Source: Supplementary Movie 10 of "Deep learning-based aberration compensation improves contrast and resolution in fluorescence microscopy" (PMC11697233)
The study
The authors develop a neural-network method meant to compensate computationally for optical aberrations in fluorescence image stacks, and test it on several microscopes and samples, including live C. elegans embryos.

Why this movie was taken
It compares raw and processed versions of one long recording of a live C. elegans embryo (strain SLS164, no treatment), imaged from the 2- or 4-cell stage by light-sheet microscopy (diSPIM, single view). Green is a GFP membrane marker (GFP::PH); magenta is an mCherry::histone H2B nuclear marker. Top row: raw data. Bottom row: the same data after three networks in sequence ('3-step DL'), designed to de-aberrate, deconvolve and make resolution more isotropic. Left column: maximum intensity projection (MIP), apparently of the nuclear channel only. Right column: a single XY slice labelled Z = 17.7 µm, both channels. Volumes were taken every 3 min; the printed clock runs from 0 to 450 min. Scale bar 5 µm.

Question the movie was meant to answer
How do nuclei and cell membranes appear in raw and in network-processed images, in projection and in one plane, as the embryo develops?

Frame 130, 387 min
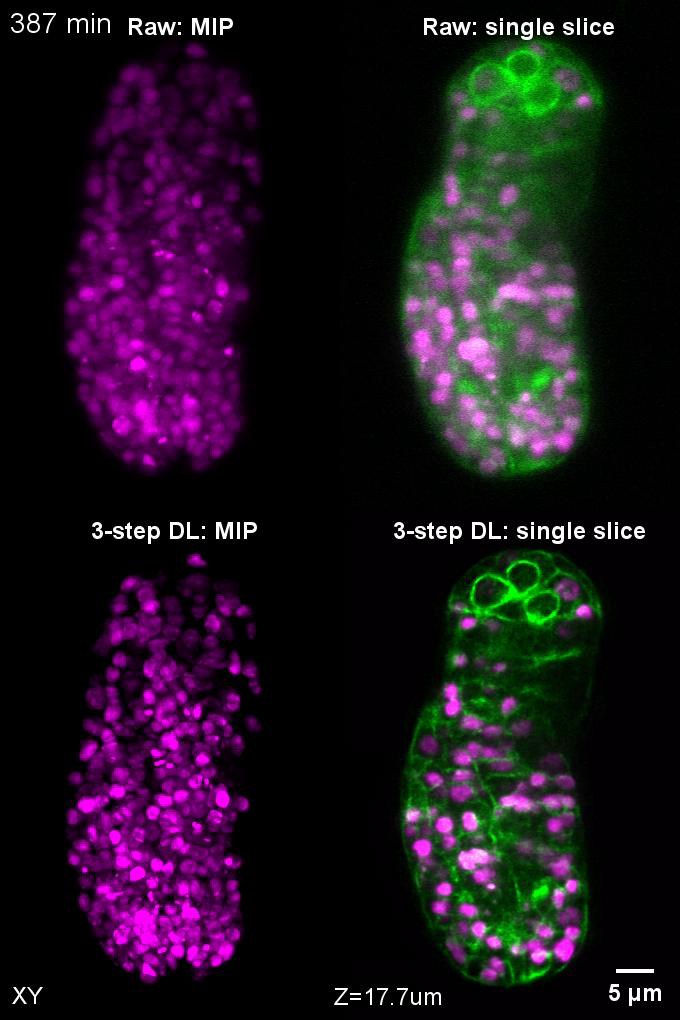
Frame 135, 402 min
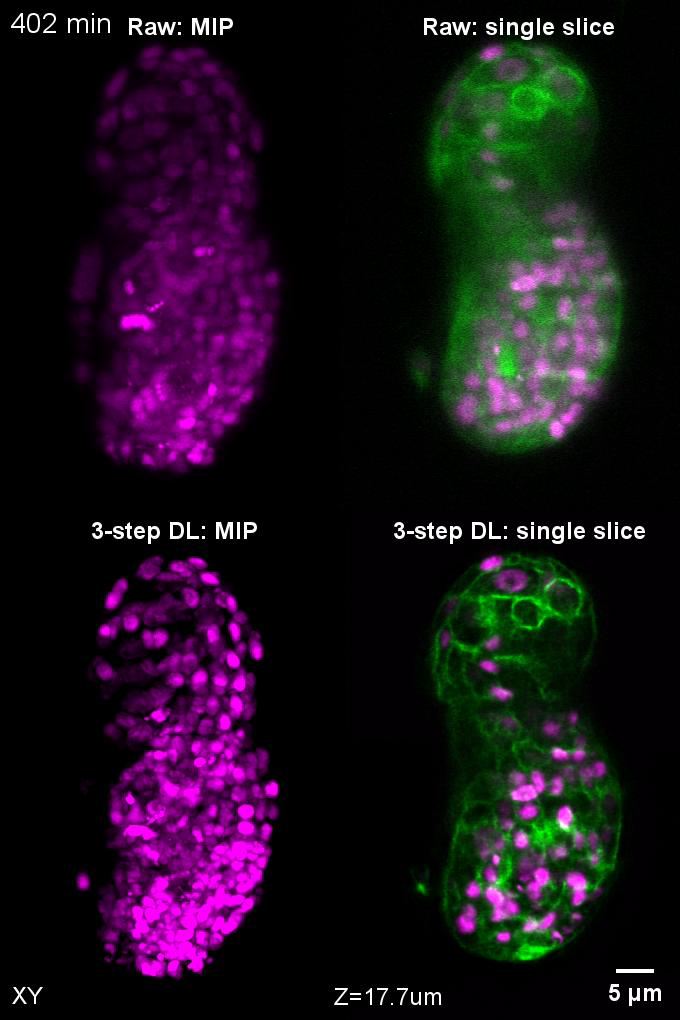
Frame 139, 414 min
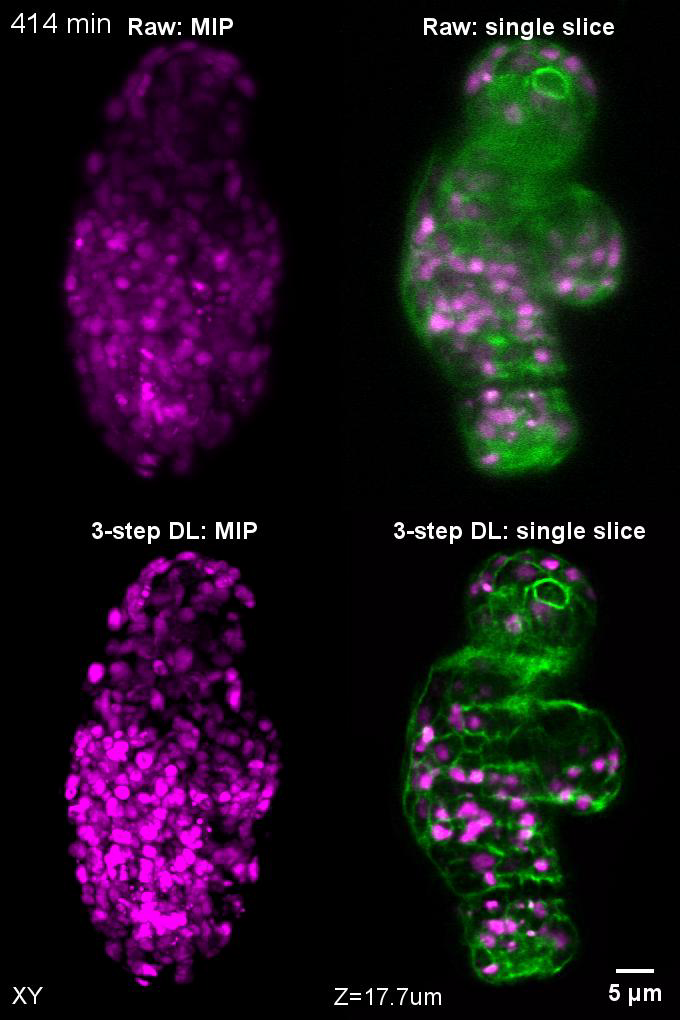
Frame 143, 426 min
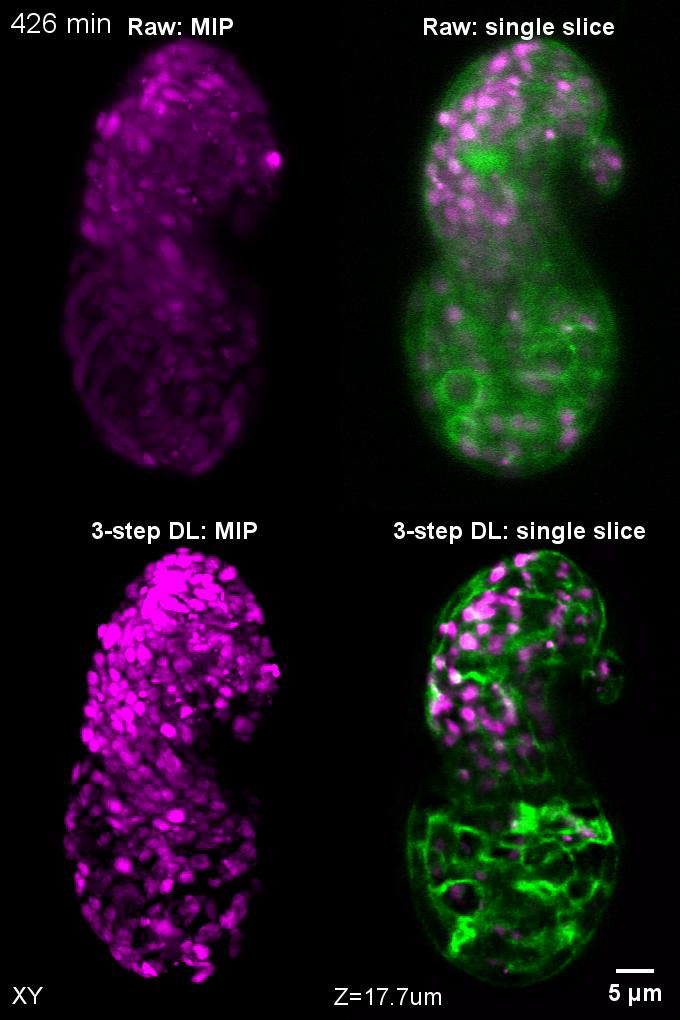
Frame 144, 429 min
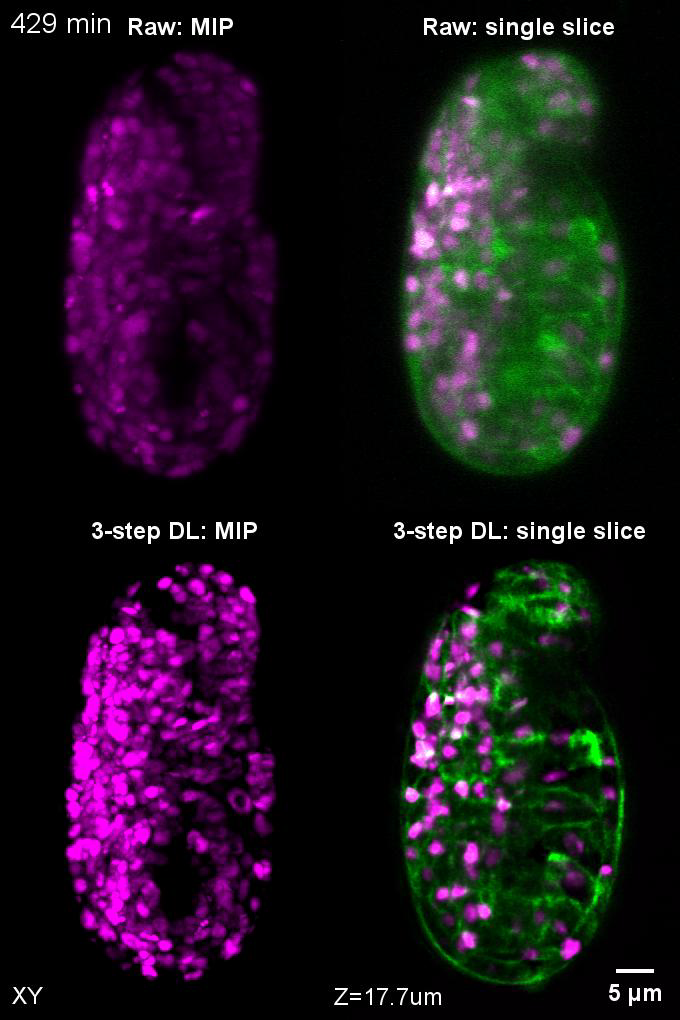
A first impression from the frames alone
Membrane-dense, nucleus-free arc across the head may be the forming nerve ring. The slice shows a curved GFP::PH-rich band crossing the packed head nuclei at 384-387 min and more clearly at 396 min. It is present in raw data and has little H2B. The notes explain only the 447-min band, as a midline or fold. In other embryos the nerve ring neuropil assembles around the comma to 1.5-fold stages, and densely packed axons would give strong membrane signal without nuclei. This is inference: a pharyngeal apical surface or a tangentially cut body fold could look alike, and 447 min may show a different structure. If right, a general membrane marker plus restoration reports neuropil assembly without a neuronal label.

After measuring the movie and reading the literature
Worm embryo's brain ring seen without neuron label
In one worm embryo whose cell membranes are all labelled, a curved membrane-rich band with few nuclei appears across the head at about the stage when the brain's ring of nerve fibres is known to form, although no neuron label or 3D view was available to prove what it is.

The brain of C. elegans, the nerve ring, is a bundle of nerve fibres around the pharynx. The first reader proposed that a general membrane label reveals it here. First the limits: this is one embryo and one plane, with no neuronal marker and no volume after onset, so the deciding tests could not be run. Within them, the observation holds and the reading is probably right, but the biology is known.

In raw data a green, anteriorly convex band crosses the lower (head) end between groups of nuclei. It appears earlier than reported: thin at about 348-351 min, a clear arc by 363-384 min. One detection rule finds it in 0 of 15 frames before and 17 of 19 frames after 348 min, at a constant position in 8 of 8 frames while the embryo is nearly still. So twitching did not make it. The band exceeds its flanks in green in 16 of 16 frames and is lower in histone in 15 of 16.

Some measurements go against it. Histone depletion beats random placement in only 9 of 16 frames; the same rule fires elsewhere in the body (0-5 hits per frame) and on large-cell borders before frame 100; the rule missed two frames, and one later hit is not the arc; extent does not rise steadily.

The best evidence for a ring is geometric. In 2 frames (387, 399 min) the plane shows two nucleus-poor spots about 10 µm apart, some 6 µm beneath the outline; at 396 min it shows an arc. A plane cutting a ring at changing angles would do this; a lumen along the axis or a surface fold would not. That these are one object, filled by neurites, is inferred. The band is more continuous in raw than in restored images. A similar band at 447 min may be the same structure but was not tracked.

Timing agrees with print: a ring is visible by comma stage, dated about 345 min after first cleavage (PMC9213002). Glia outline the ring early (PMC5874040), so the band need not be purely neuronal.

The source paper discusses the nerve ring only with the ttx-3B label and in adults; Fig. 5 and Supp. Figs 28-33 do not point to it in the GFP::PH embryo. PMC9213002 already describes a comma-stage image with ubiquitous histone and a broad membrane label, ring encircled. What is left is a single-embryo time course with a pie-1-driven label, unrepeated: Movie 11 is the same embryo before onset and Movie 12 uses another label.

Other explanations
1) Pharyngeal apical surface or lumen (about 0.04). For: membrane-dense, in the head. Against: it should run along the body axis at the centre; the arc is transverse, and in 2 frames paired spots lie 10 µm apart either side of the centre. No apical marker to test it.

2) Tangentially cut body surface or fold (about 0.04 for the arc; higher, perhaps 0.25, for 447 min). For: the embryo rolls and folds. Against: the arc is present in 8 of 8 frames before large movement, and the spots are about 6 µm below the outline.

3) Pharynx-boundary membranes or CEPsh glial processes as sole cause (about 0.06). Glia outline the ring early (PMC5874040); a glial share is likely and cannot be separated with this label. 

4) Network artefact (<0.01). Raw shows it, and more continuously than the restored image, which breaks it into segments.

5) Dying cells or debris (<0.01). Bright H2B dots sit near the midline, but the band is H2B-poor.

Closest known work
PMC9213002 (opened), nearest. The Fig. 4a legend describes a fluorescence cross-section of a comma-stage embryo with a ubiquitous histone marker and a 'broadly expressed cell membrane label', nerve ring encircled; I read the legend, not the image. The text says the ring is visible by comma, and EM counts its neurites. Same: stage, structure, two-colour logic. Differs: the promoter of that label was not found in the passages read; here it is pie-1-driven GFP::PH followed in one plane over time. Left as new: only that single-embryo time course.

PMC5874040 (opened): ring assembly begins between bean and comma; neuron-specific reporter.

PMC8843091 (opened): AIB neurites enter the ring about 400 min post fertilization; cell-specific labels.

PMC7721714 (not opened, abstract opening only): whole-embryo membrane segmentation; not checked for the nerve ring.

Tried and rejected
Random-placement test for green: biased, since the ridge was selected for brightness and early frames pass too; replaced by one rule on every frame and three thresholds. That rule is not specific to neuropil: it fires elsewhere in the body (0-5 times per frame) and on large-cell outlines before frame 100, so only the head before/after comparison in 102-135 is used. Automated ridge length breaks the arc into arms at 126-129; column-wise extent used instead, as an upper limit, and it shows no steady growth. Tracking through 414-450 min not attempted because the embryo moves too much between volumes. 3D ring test impossible: the only volume (Movie 11) is before onset.

